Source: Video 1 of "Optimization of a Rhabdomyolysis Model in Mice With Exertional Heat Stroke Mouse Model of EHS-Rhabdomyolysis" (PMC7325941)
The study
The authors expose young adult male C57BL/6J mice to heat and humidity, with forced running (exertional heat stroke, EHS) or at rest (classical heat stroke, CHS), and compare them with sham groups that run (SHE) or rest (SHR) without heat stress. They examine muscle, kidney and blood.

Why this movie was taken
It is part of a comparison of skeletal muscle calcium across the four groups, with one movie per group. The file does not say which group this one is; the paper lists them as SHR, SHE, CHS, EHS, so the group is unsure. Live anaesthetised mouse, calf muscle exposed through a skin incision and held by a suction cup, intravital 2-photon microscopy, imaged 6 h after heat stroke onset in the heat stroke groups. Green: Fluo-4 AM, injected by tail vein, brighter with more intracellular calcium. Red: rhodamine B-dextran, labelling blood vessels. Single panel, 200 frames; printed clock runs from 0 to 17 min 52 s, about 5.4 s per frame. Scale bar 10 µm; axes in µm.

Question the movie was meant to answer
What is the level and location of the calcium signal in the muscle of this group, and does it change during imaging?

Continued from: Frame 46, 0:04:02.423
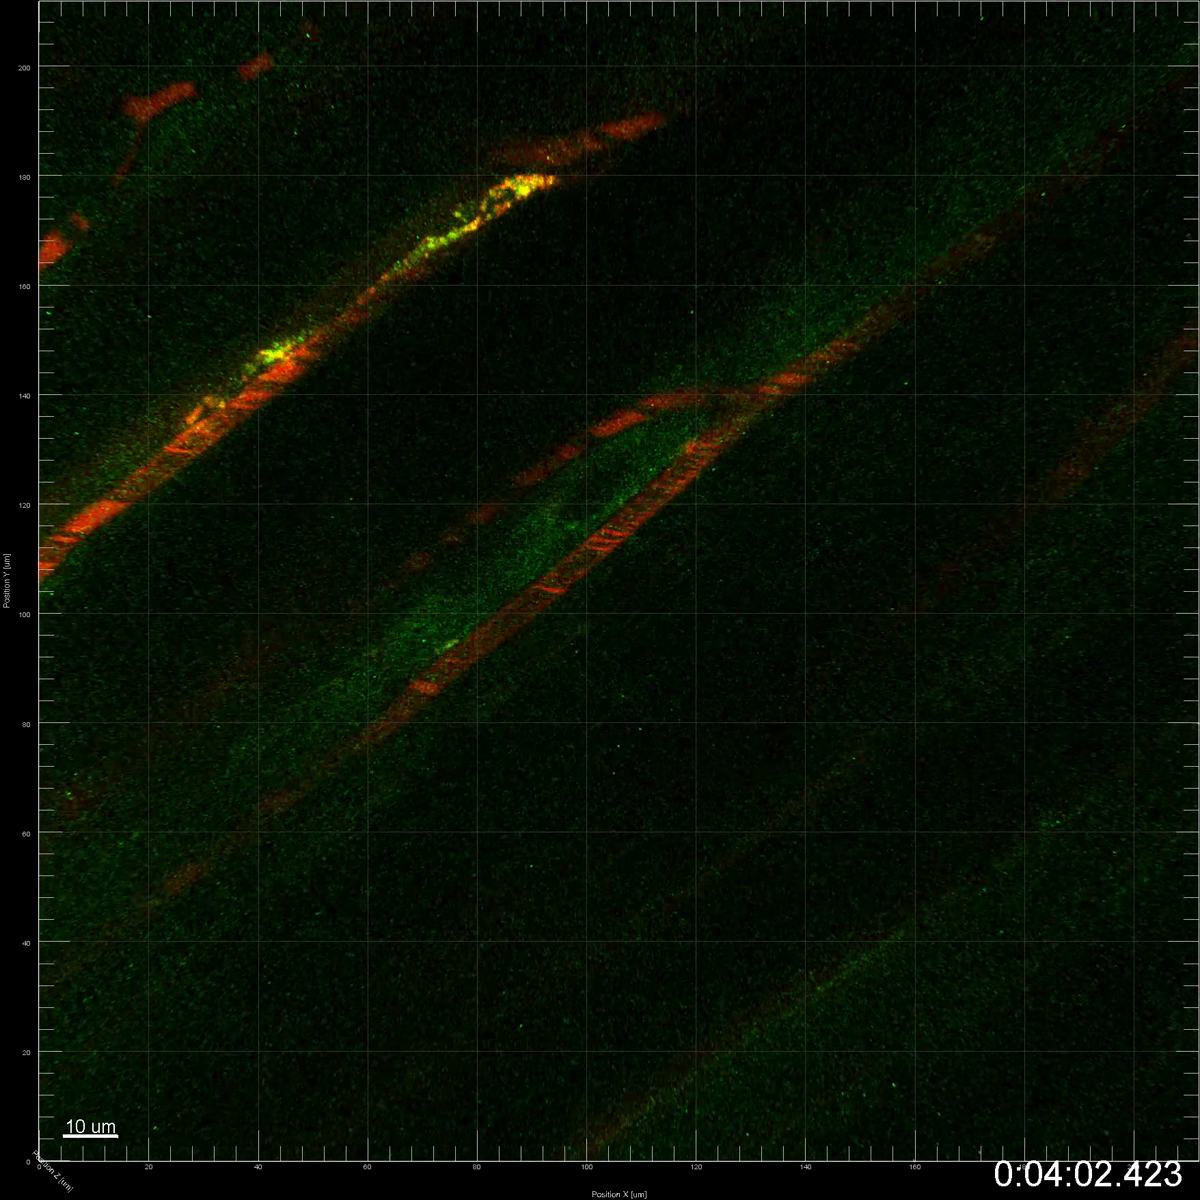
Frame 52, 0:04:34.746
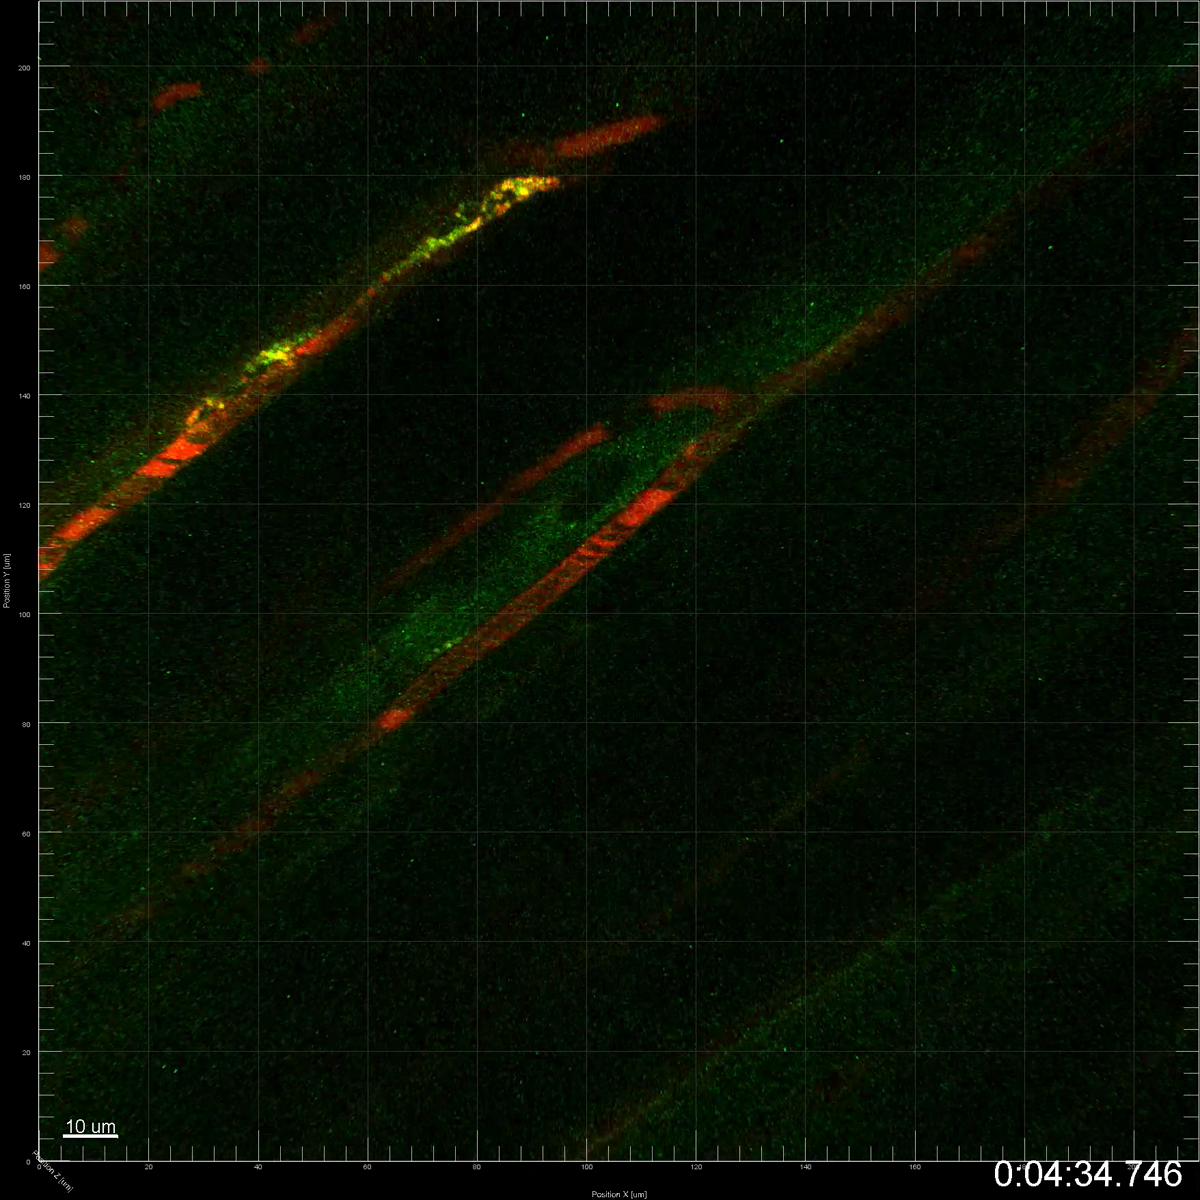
The fork's upper arm falls back into near-standstill after its brief run of red cells. The series of gaps thins out within one scan, and by the next a continuous plasma column fills most of the arm, with a single gap left close to the fork. That gap then moves about 12 µm away from the fork in one scan interval and stays within a few micrometres for the last 16 s, edging slightly back. If it is one cell, flow here comes in short pushes separated by near-stops, probably as the small pressure difference across the arm fluctuates.

The branched capillary shifts its segments briefly, then stops: since about 4:18 its smaller, widely spaced plasma segments have stayed in place. The thin side branch below the junction has dimmed too. The edge vessel's blood has at last moved: within the last scan its gap slides nearly 2 µm outward, away from the junction, and the inner segment re-forms larger. It was therefore not plugged, and a small local pressure change probably affected the whole corner.

The granule-lined capillary and the lower arm keep exchanging banded blood for short plasma plugs. Fluo-4 in the strip between the arms is about a tenth brighter than at the start, with no wave or contraction; a small focal drift could explain that.

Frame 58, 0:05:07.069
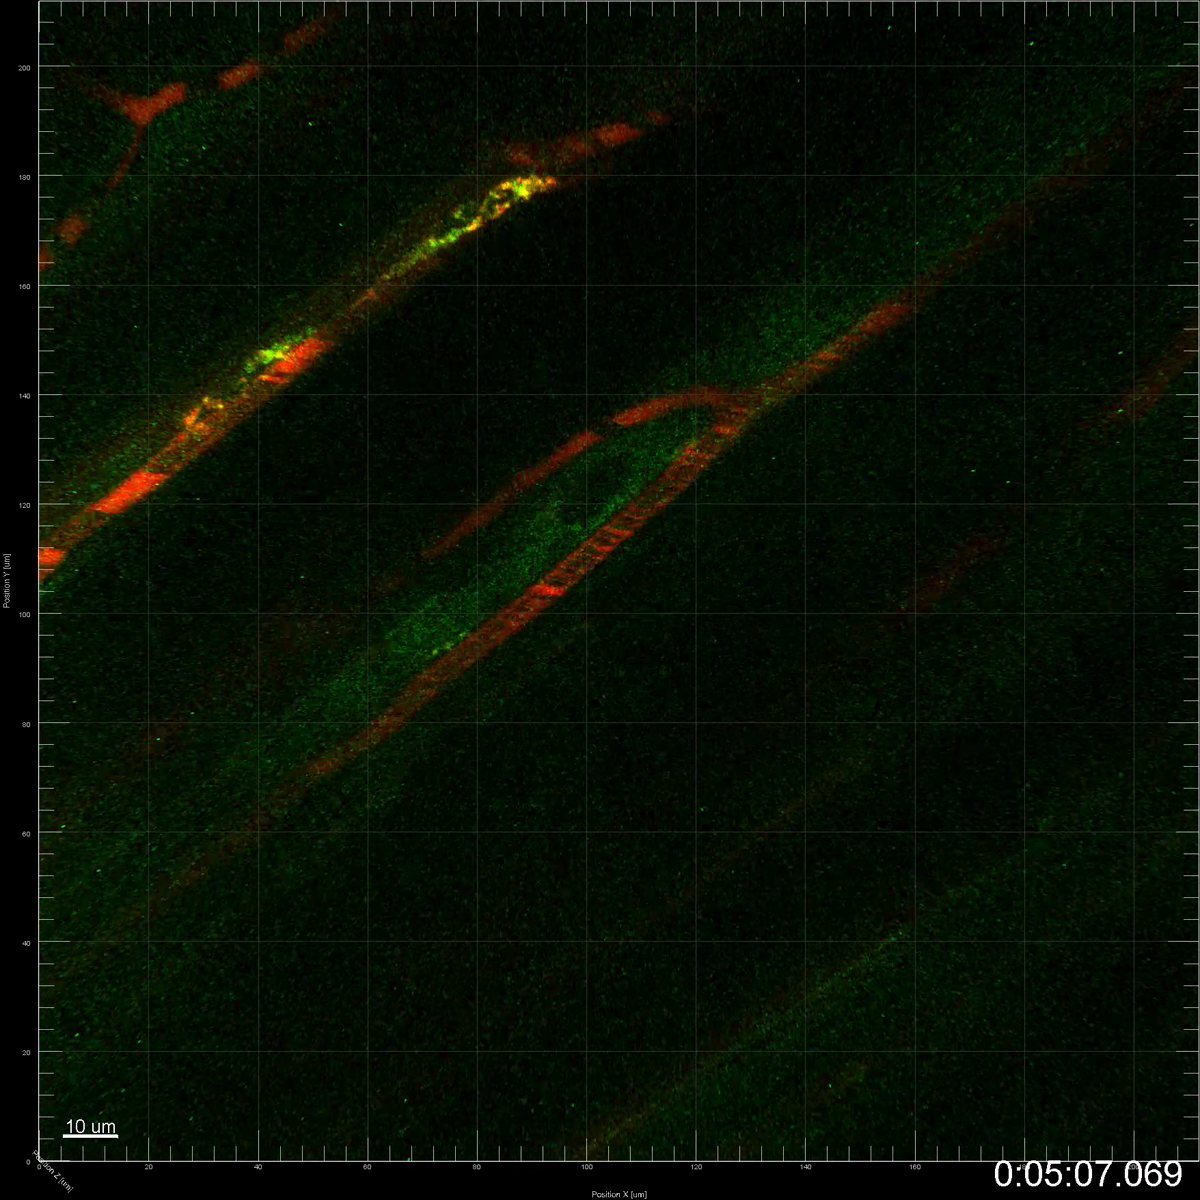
The branched capillary starts flowing again. Its plasma segments stay locked until 4:51, a pause of more than half a minute; then, within one scan, dextran fills the junction, re-outlines the thin side branch and spreads along the main limb. The junction stays filled over the last three scans, but the limb's segments rearrange each time, so blood is passing rather than standing still. The side branch dimmed during the pause and returned with flow, and probably depends on pressure at this junction.

The edge vessel's gap creeps about 1 µm farther outward while the limb is paused, then holds. The side branch points toward it; if the two connect, which these frames cannot confirm, the edge vessel may be a poorly fed offshoot.

In the fork's upper arm, the gap holds for two scans, then a continuous plasma column replaces it. New gaps appear near the fork, and a narrow one now lies farther along, fitting the earlier pattern of short pushes between near-stops. The lower arm again shows closely spaced gaps, so red cells continue to arrive there more densely.

After five minutes, the fibres' Fluo-4 remains faint, with no abrupt calcium rise following these local flow changes.

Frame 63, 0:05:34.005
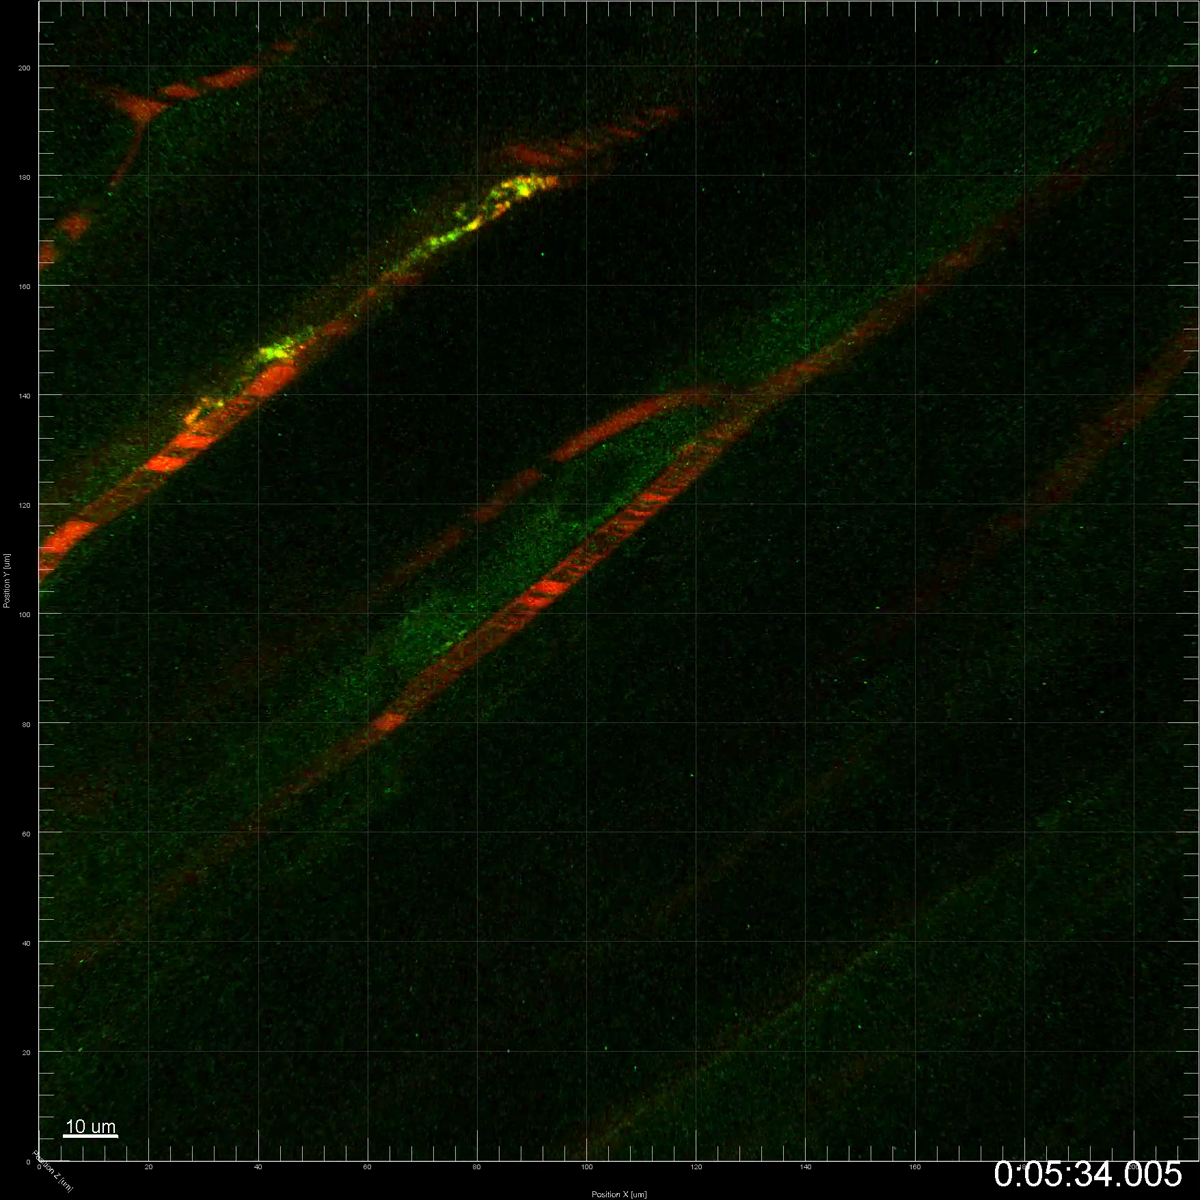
The branched capillary keeps flowing: plasma segments along its main limb rearrange in every scan, and the junction alternately narrows and refills as red cells pass. Its thin side branch stays outlined by dextran without obvious red-cell gaps, so it may be skimming mainly plasma, although a vessel this narrow could hide gaps. The edge vessel's gap barely moves until the last scan, when it may start to edge back inward by about a micrometre. Its blood is almost stagnant, consistent with a poorly fed offshoot but not proof of a connection.

The fork's upper arm takes in another series of red cells. Several gaps divide its dextran, then a plasma column about 30 µm long follows from the fork, and the pattern barely shifts over the last 5 s. This repeats the push-and-pause pattern, while the lower arm keeps exchanging dense bands for plasma plugs.

The fibres show no abrupt calcium response: Fluo-4 stays faint, a little over a tenth brighter between the arms than at the start, and the dark patch persists.

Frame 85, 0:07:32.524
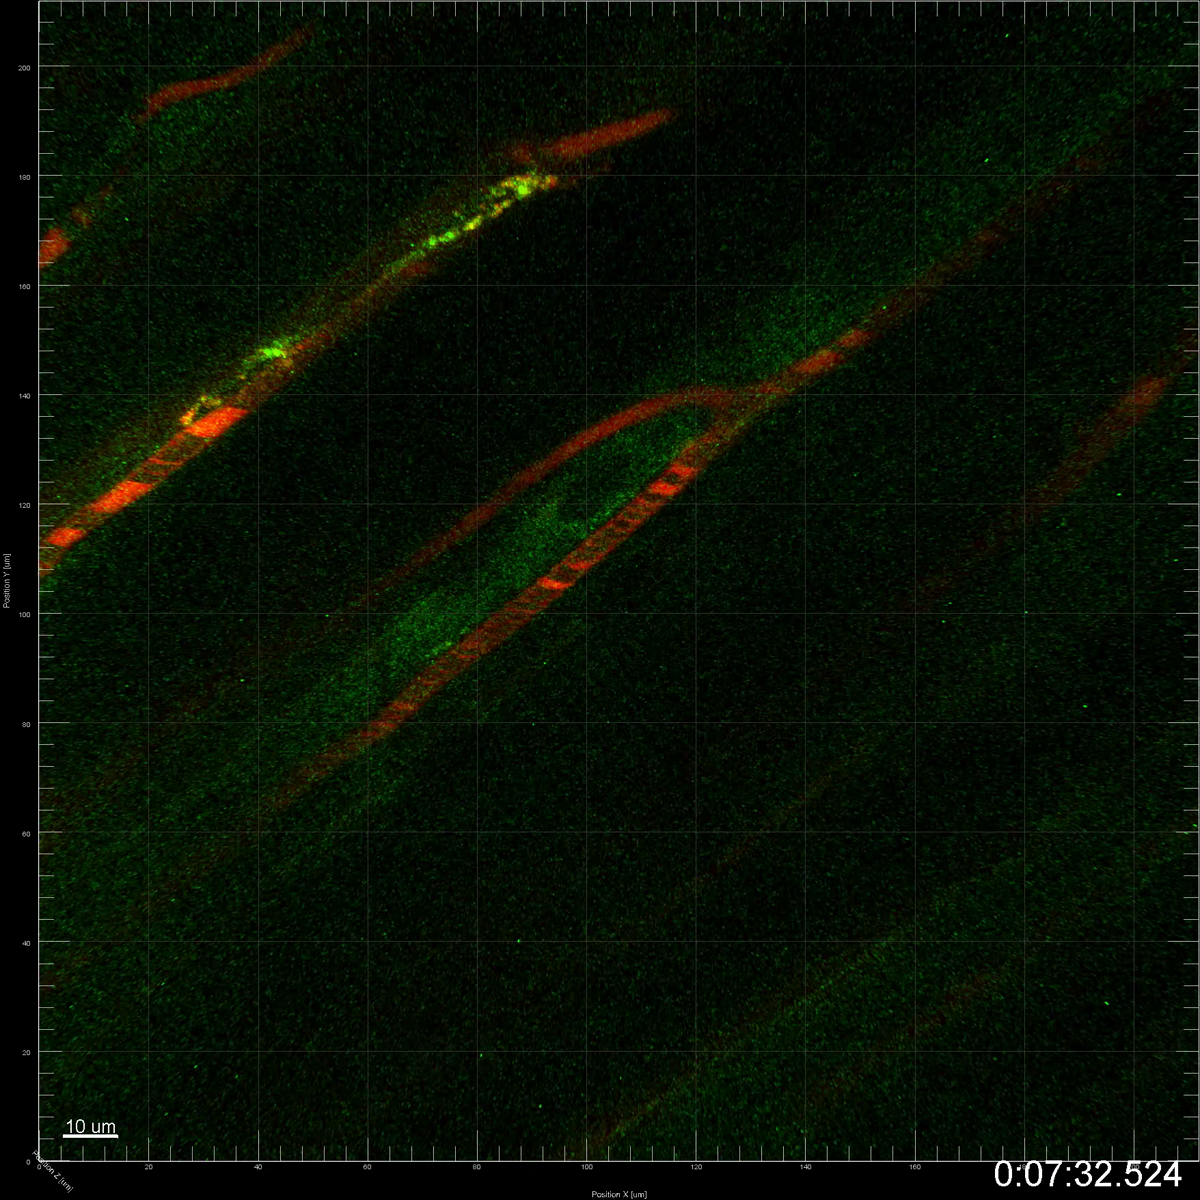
The branched capillary almost stops. From about 6:06 a long red-cell gap in its main limb creeps toward the junction, some 10 µm in about 40 s, with a plasma column following until it fills the limb; over the last half minute that column hardly moves. The crawl shows that blood here flows toward the junction, at well under 1 µm/s. The thin side branch fades as the limb slows and stays dark, so its supply probably fails whenever junction flow does, although cells lodged at its mouth would look the same.

The edge vessel's blood creeps inward by about 3 µm over these two minutes, undoing the outward shift of around 4:30. Its inner segment dims, and faint dextran trails toward the junction, which modestly supports a connection.

The fork's upper arm alternates between gaps and continuous plasma, as before, and its lower arm moves from fine dense bands to larger plasma plugs.

The Fluo-4 strip between the arms is now up to about 15–20% brighter than at the start, while the dark fibres nearby are not. A slow local calcium rise or a small focal drift could do this; no wave or contraction appears. The granules' dextran-channel signal has lost more than half, far more than passing plasma or their own Fluo-4-channel signal, as bleaching of trapped dye would.

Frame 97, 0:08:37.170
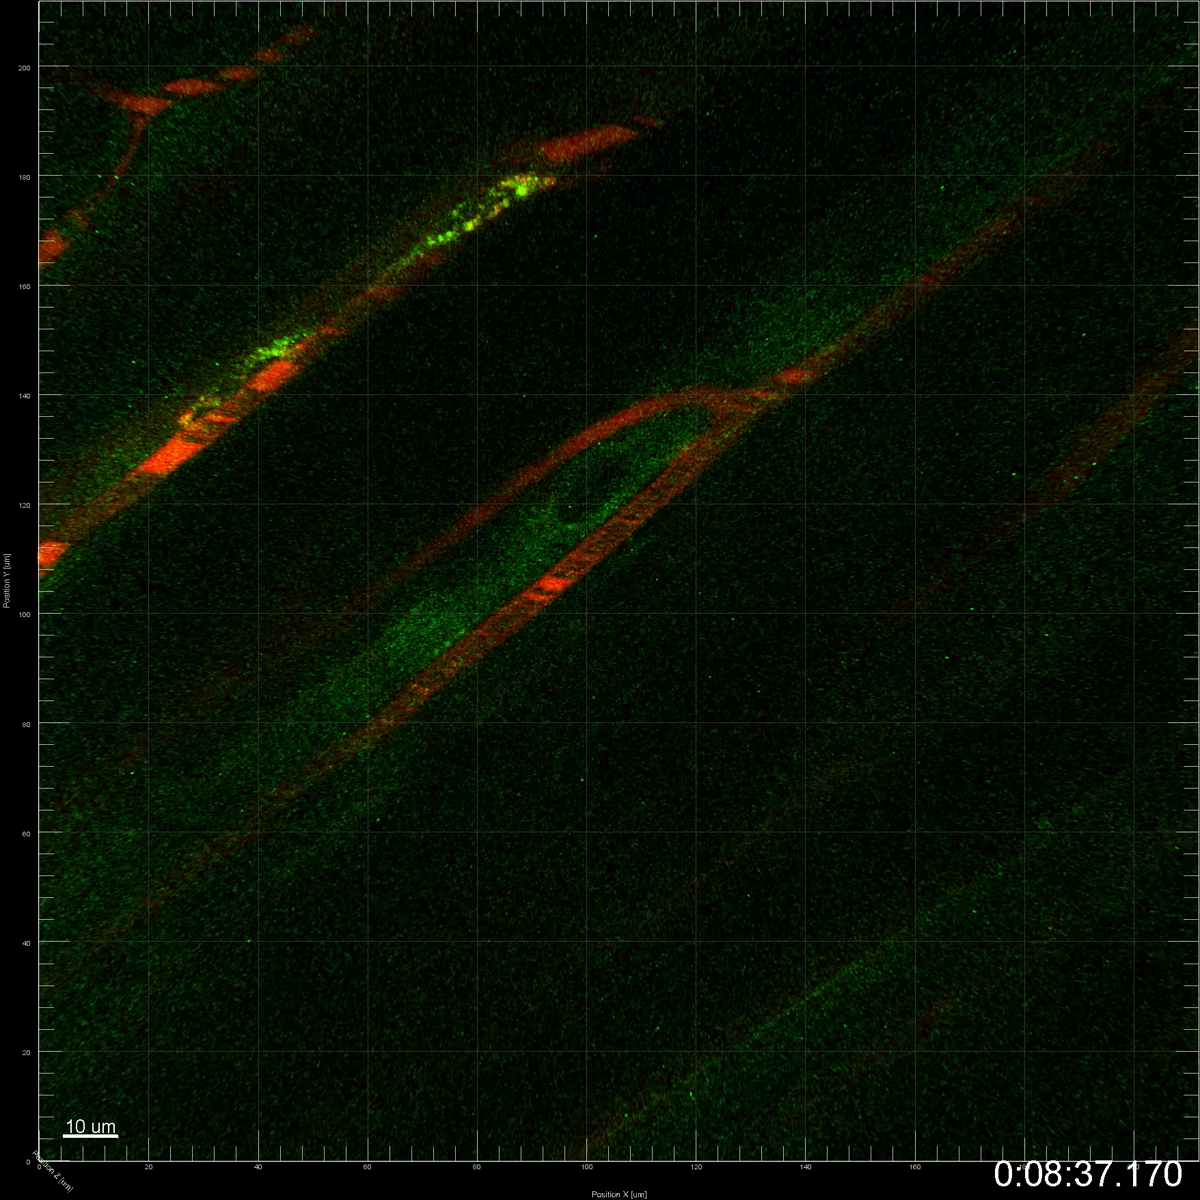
The branched capillary starts flowing again and the thin side branch refills with plasma at once. Within one scan, by 7:37, gaps re-enter the main limb and dextran re-outlines the branch; the junction is filled by 8:05, and a fine line now runs from the junction almost to the edge vessel. This strengthens the case that the two connect, though a slight focal shift may help reveal the branch. The edge vessel keeps its outer segment and dim inner trail in place, so its blood has probably settled after creeping inward. In the main limb, gaps still divide the plasma, consistent with red cells returning in single file.

The fork's upper arm shows almost unbroken plasma in every scan over this minute, unlike its earlier intermittent gaps. Red cells are probably being diverted into the lower arm, which stays densely banded with passing plasma plugs; uniform plasma cannot show whether the upper arm is still flowing.

The Fluo-4 haze between the arms stays well below the granules' signal and keeps its place, a little under a fifth brighter than at the start. It shows no jump as flow returns, so it does not follow these flow changes. The dark patch between the arms also persists.

